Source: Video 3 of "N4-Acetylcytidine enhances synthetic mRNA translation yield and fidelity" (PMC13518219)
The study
The authors make mRNAs in vitro with modified nucleotides, N4-acetylcytidine (ac4C) or N1-methylpseudouridine (m1Ψ), put them into cells and measure how they are translated, including on single mRNAs in living cells.

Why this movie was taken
It is a ribosome runoff assay in human U-2 OS cells. Harringtonine blocks new initiation, while ribosomes already elongating may continue. Red is the reporter mRNA, bound by a fluorescent coat protein (tdMCP–mScarlet–tagRFPT–CAAX) that tethers it to the plasma membrane. Green is scFv–sfGFP, which binds nascent SunTag peptides; a green spot on an mRNA marks a translation site. Four panels: top row ac4C mRNA, bottom row m1Ψ mRNA; left column control siRNA, right column siRNA against ZNF598, an E3 ligase that ubiquitinates collided ribosomes. TIRF microscopy, one frame every 10 s for 30 min; the clock shows minutes, and 0 is about 1 min after harringtonine was added. Scale bars 10 µm.

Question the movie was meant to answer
How do the translation-site signals behave over time after harringtonine, and does this depend on the mRNA modification or on ZNF598 depletion?

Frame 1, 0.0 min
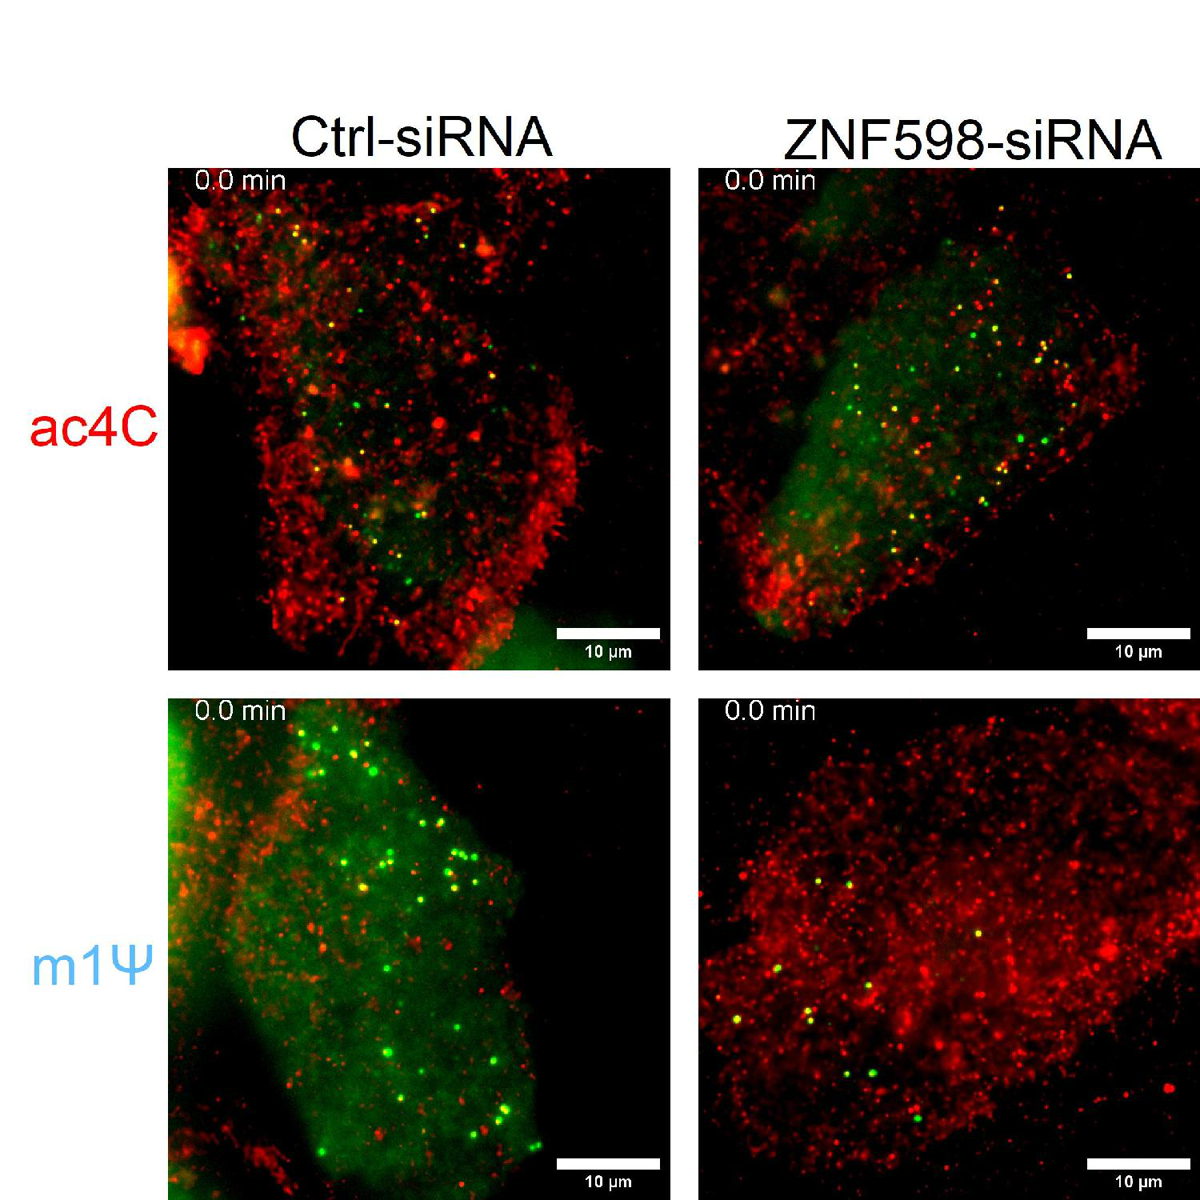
Each reporter mRNA is held at the plasma membrane by its CAAX-anchored coat protein, while ribosomes travel along it making SunTag peptides. scFv–sfGFP binds these peptides as they emerge, so a spot's brightness roughly reports how many nascent chains the mRNA carries. Harringtonine is known to trap newly assembled ribosomes at the start codon while those further along continue. Signal should therefore fade as ribosomes finish and release their chains, and slow or stalled ribosomes should keep it longer. ZNF598 normally marks collided ribosomes for rescue, so if collisions hold ribosomes on either mRNA, its depletion could prolong the signal.

About a minute into the block, all four cells still carry loaded ribosomes, as scFv spots coincide with mRNA spots. Most coat-protein spots lack scFv, so those mRNAs are probably silent; the dense, threadlike coat signal at the edges of the ac4C control cell is probably anchor protein in membrane protrusions. scFv spots without mRNA may be released proteins. The m1Ψ control cell has brighter sites than the ac4C control cell, perhaps reflecting more ribosomes per mRNA, but it also has more diffuse scFv. Each cell's later signal is therefore best compared with its own start.

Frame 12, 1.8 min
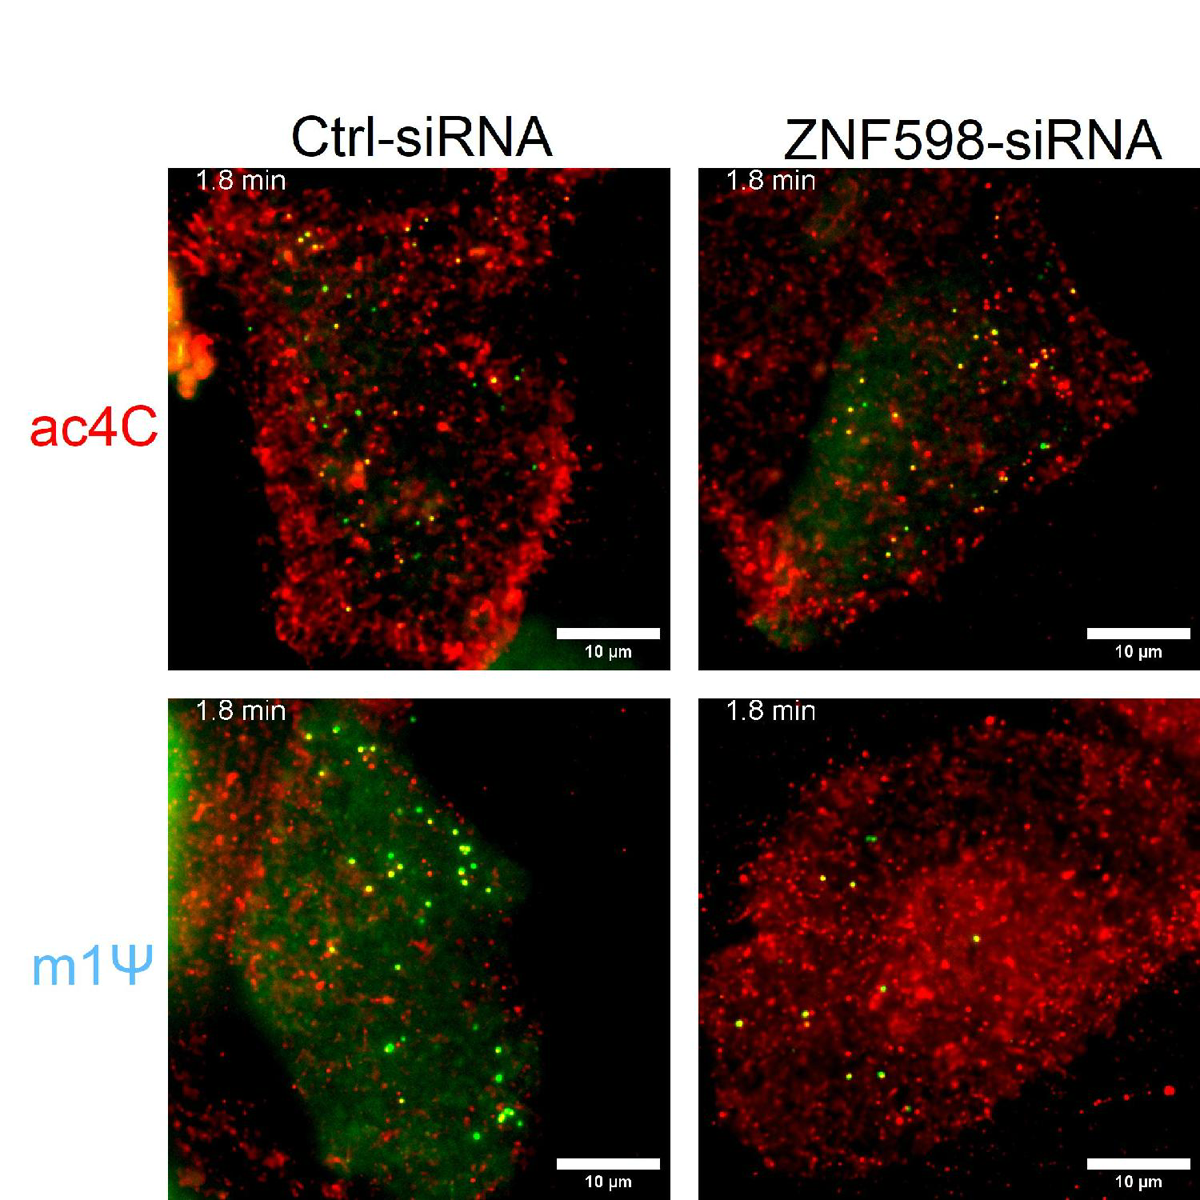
Ribosomes that had already started are still carrying nascent chains on most translating mRNAs, nearly three minutes after harringtonine was added. All four cells retain most of their scFv-marked sites, and many that overlap coat protein stay close to where they began, as expected for membrane-tethered mRNAs. In the m1Ψ ZNF598-depleted cell, nearly all of the few starting sites can still be matched. The m1Ψ control cell keeps its clusters and its summed site signal has not fallen, although its diffuse scFv is down by about a fifth; bleaching or focus could cause that without any chain being released. In the other three cells the site signal is down by only a tenth to a fifth, too little to call unloading.

An early lag is plausible: as leading ribosomes finish, those behind them are probably still making SunTag epitopes and recruiting scFv, and the drug needs time to act. Persistence therefore does not yet indicate stalling. In the ac4C control cell, dim scFv spots shift or flicker between frames, and those without mRNA may be freed proteins. No clear effect of modification or ZNF598 has emerged.

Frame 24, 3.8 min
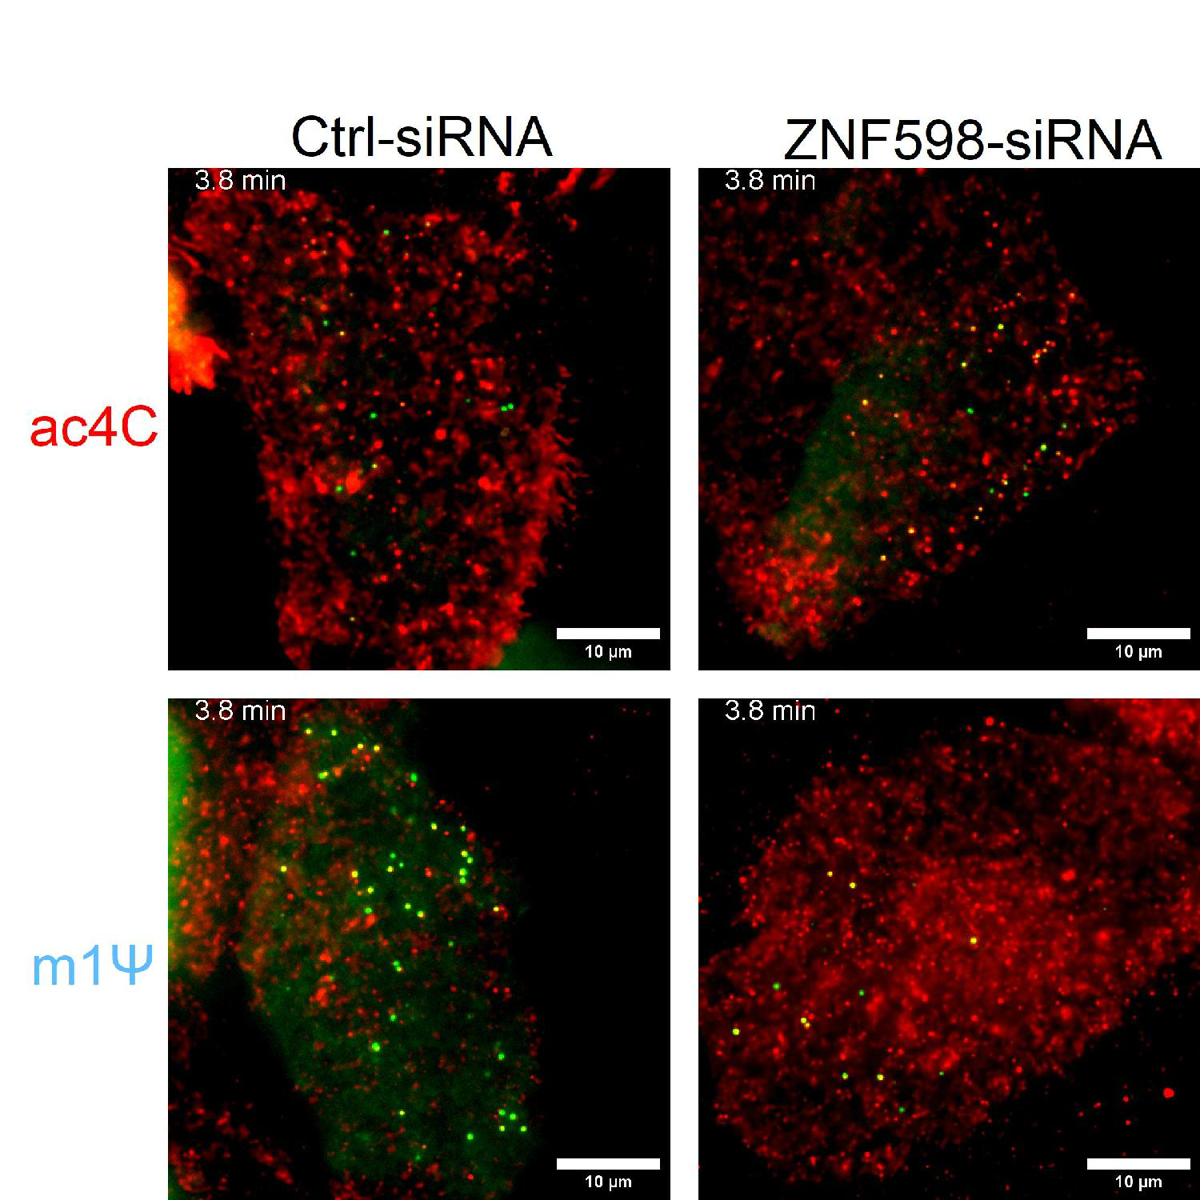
Ribosomes on ac4C mRNA now appear to be running off in the control cell: only about half of the scFv-marked sites remain nearly five minutes after harringtonine, bright ones being lost along with dim ones. Many sites lose more than half of their scFv within this two-minute interval. A small group near one edge of the cell is largely lost while coat protein stays abundant there, so completed chains leaving the ribosomes are a likelier cause than wholesale loss of mRNA from the membrane. Some remaining scFv spots lack obvious mRNA and may be released proteins.

The ac4C ZNF598-depleted cell keeps a slightly larger share of its sites, about three-fifths, including a cluster near its tip, but many carry less scFv relative to coat protein, suggesting partial unloading. Both m1Ψ cells still hold most of their sites, so their ribosomes may be finishing more slowly. In the m1Ψ control cell diffuse scFv has roughly halved, yet its sites are no weaker, so bleaching is unlikely to explain the ac4C loss if the cells were lit alike. With one cell per condition, a ZNF598 effect remains tentative.

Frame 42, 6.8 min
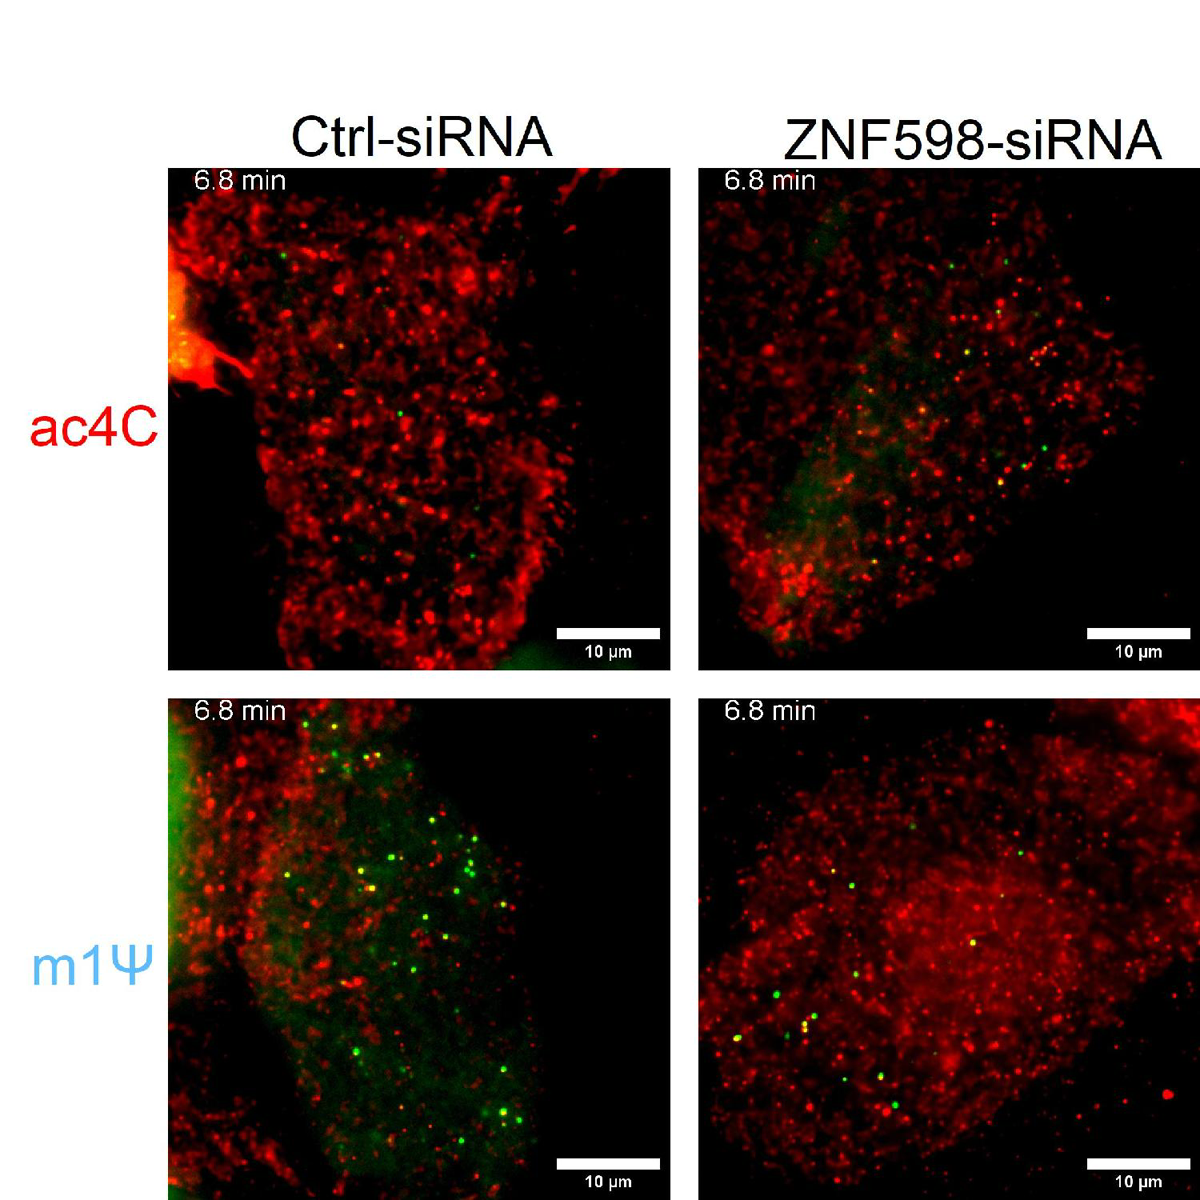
Ribosomes on ac4C mRNA have nearly finished running off in the control cell: only a few clear scFv spots remain almost eight minutes after harringtonine, while coat protein stays abundant. One bright spot in mid-cell persists through the interval, wandering over about 3 µm without obvious coat protein, so it need not be a translating mRNA.

In the ac4C ZNF598-depleted cell, ribosomes are also unloading, but a larger share of sites survives. The cluster near its tip keeps its coat protein while losing most of its scFv, as expected if mRNAs stay tethered and nascent chains leave.

The m1Ψ control cell has lost almost none of its sites: about fifty are still marked, and those that can be followed carry as much scFv as at the start of the interval, although diffuse scFv is down to about a third of its starting level. Bleaching has therefore not erased the bound signal, though the brightest sites are clipped and could hide some dimming; ribosomes on m1Ψ are probably slow or held up. The m1Ψ ZNF598-depleted cell also keeps its few sites, several in place. Slower clearance on m1Ψ is gaining support. ZNF598 loss may prolong occupancy on ac4C, but on m1Ψ neither cell has emptied enough to tell, starting loads differ and each condition is one cell.

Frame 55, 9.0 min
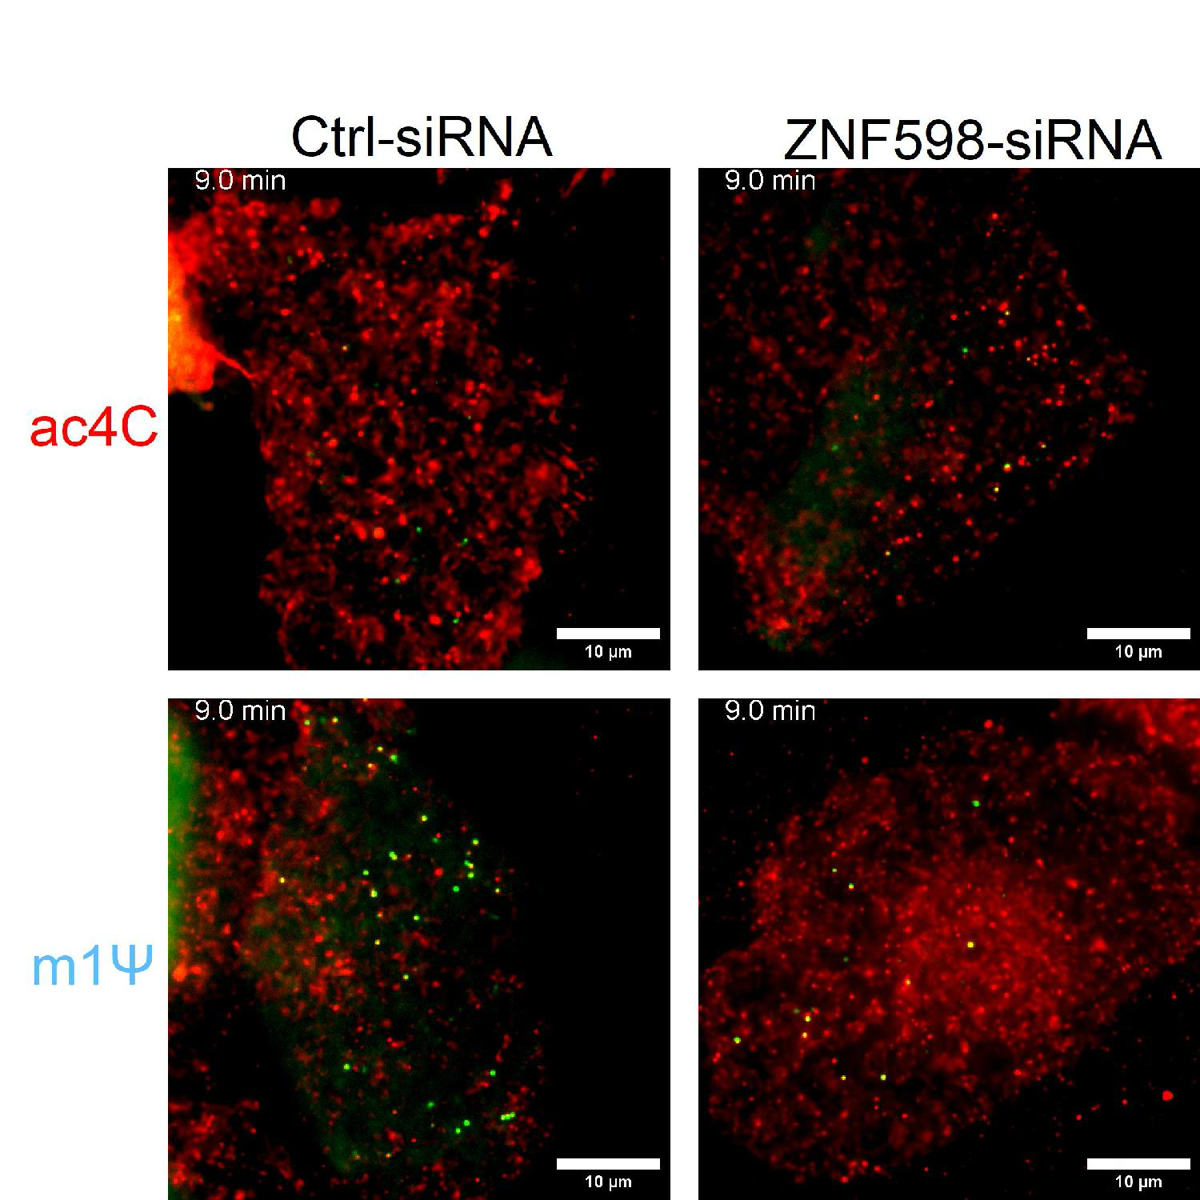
Ribosomes have almost emptied from ac4C mRNA in the control cell about ten minutes after harringtonine, while m1Ψ mRNAs still hold many nascent chains. In the ac4C control cell, most remaining scFv spots turn up in different places from frame to frame without coat protein, so they are probably freed proteins, including the mid-cell spot I followed earlier, which has now gone. One faint site stays in place with its coat protein, perhaps a single mRNA with a slow or stalled ribosome.

The ac4C ZNF598-depleted cell keeps unloading, down to a handful of sites, so its runoff seems delayed rather than blocked. The m1Ψ control cell loses few sites, though several have less scFv relative to coat protein, suggesting partial unloading or bleaching. The m1Ψ ZNF598-depleted cell loses several spots, some without obvious mRNA; most survivors sit on coat protein and barely move. The modification difference strengthens, but a ZNF598 effect on m1Ψ now looks less convincing.

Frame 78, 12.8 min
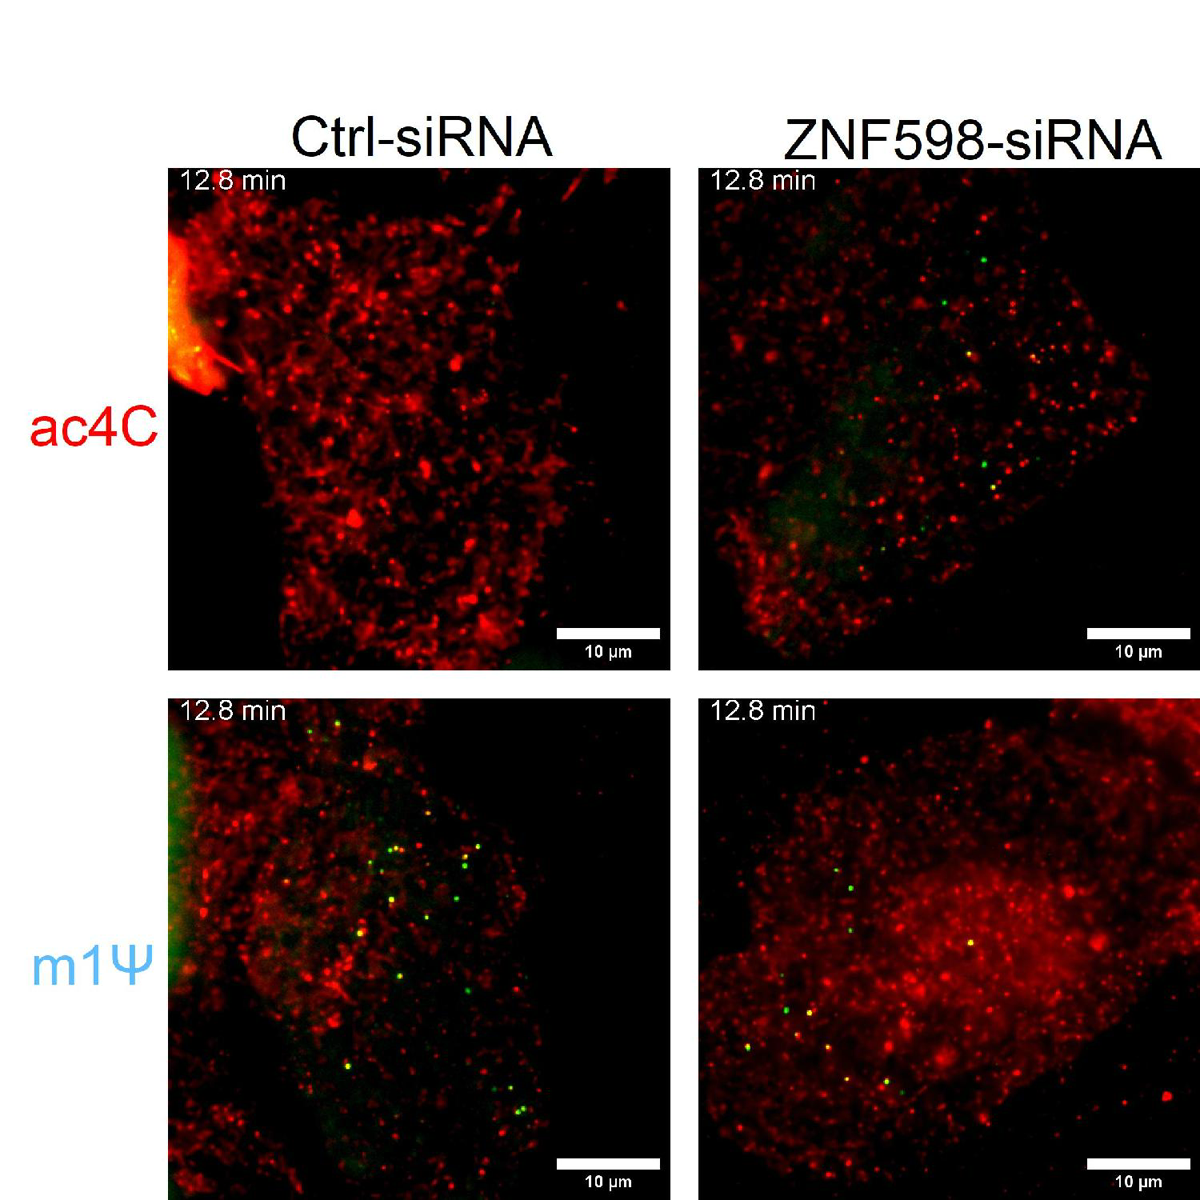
The ac4C control cell has finished running off, whereas the other three cells still carry nascent chains nearly 14 minutes after harringtonine. Its one faint site on coat protein disappears early in the interval, so that ribosome was probably slow rather than permanently stalled. Coat protein remains abundant, so its emptying is unlikely to reflect wholesale mRNA loss.

In the ac4C ZNF598-depleted cell, the decline has levelled off at about a dozen scFv spots, roughly a quarter of the starting number. Several sit on coat protein near their earlier positions and may mark lingering ribosomes; others lack mRNA, come and go between frames and are probably freed proteins. This residue tempers my view that runoff there is simply delayed.

The m1Ψ control cell now loses roughly a third of its sites, most steeply in one half of the cell, while its diffuse scFv fades, so release and bleaching may both contribute. The m1Ψ ZNF598-depleted cell keeps about the same number, including the bright central site. That fits prolonged occupancy without ZNF598, but its few sites make the comparison weak.

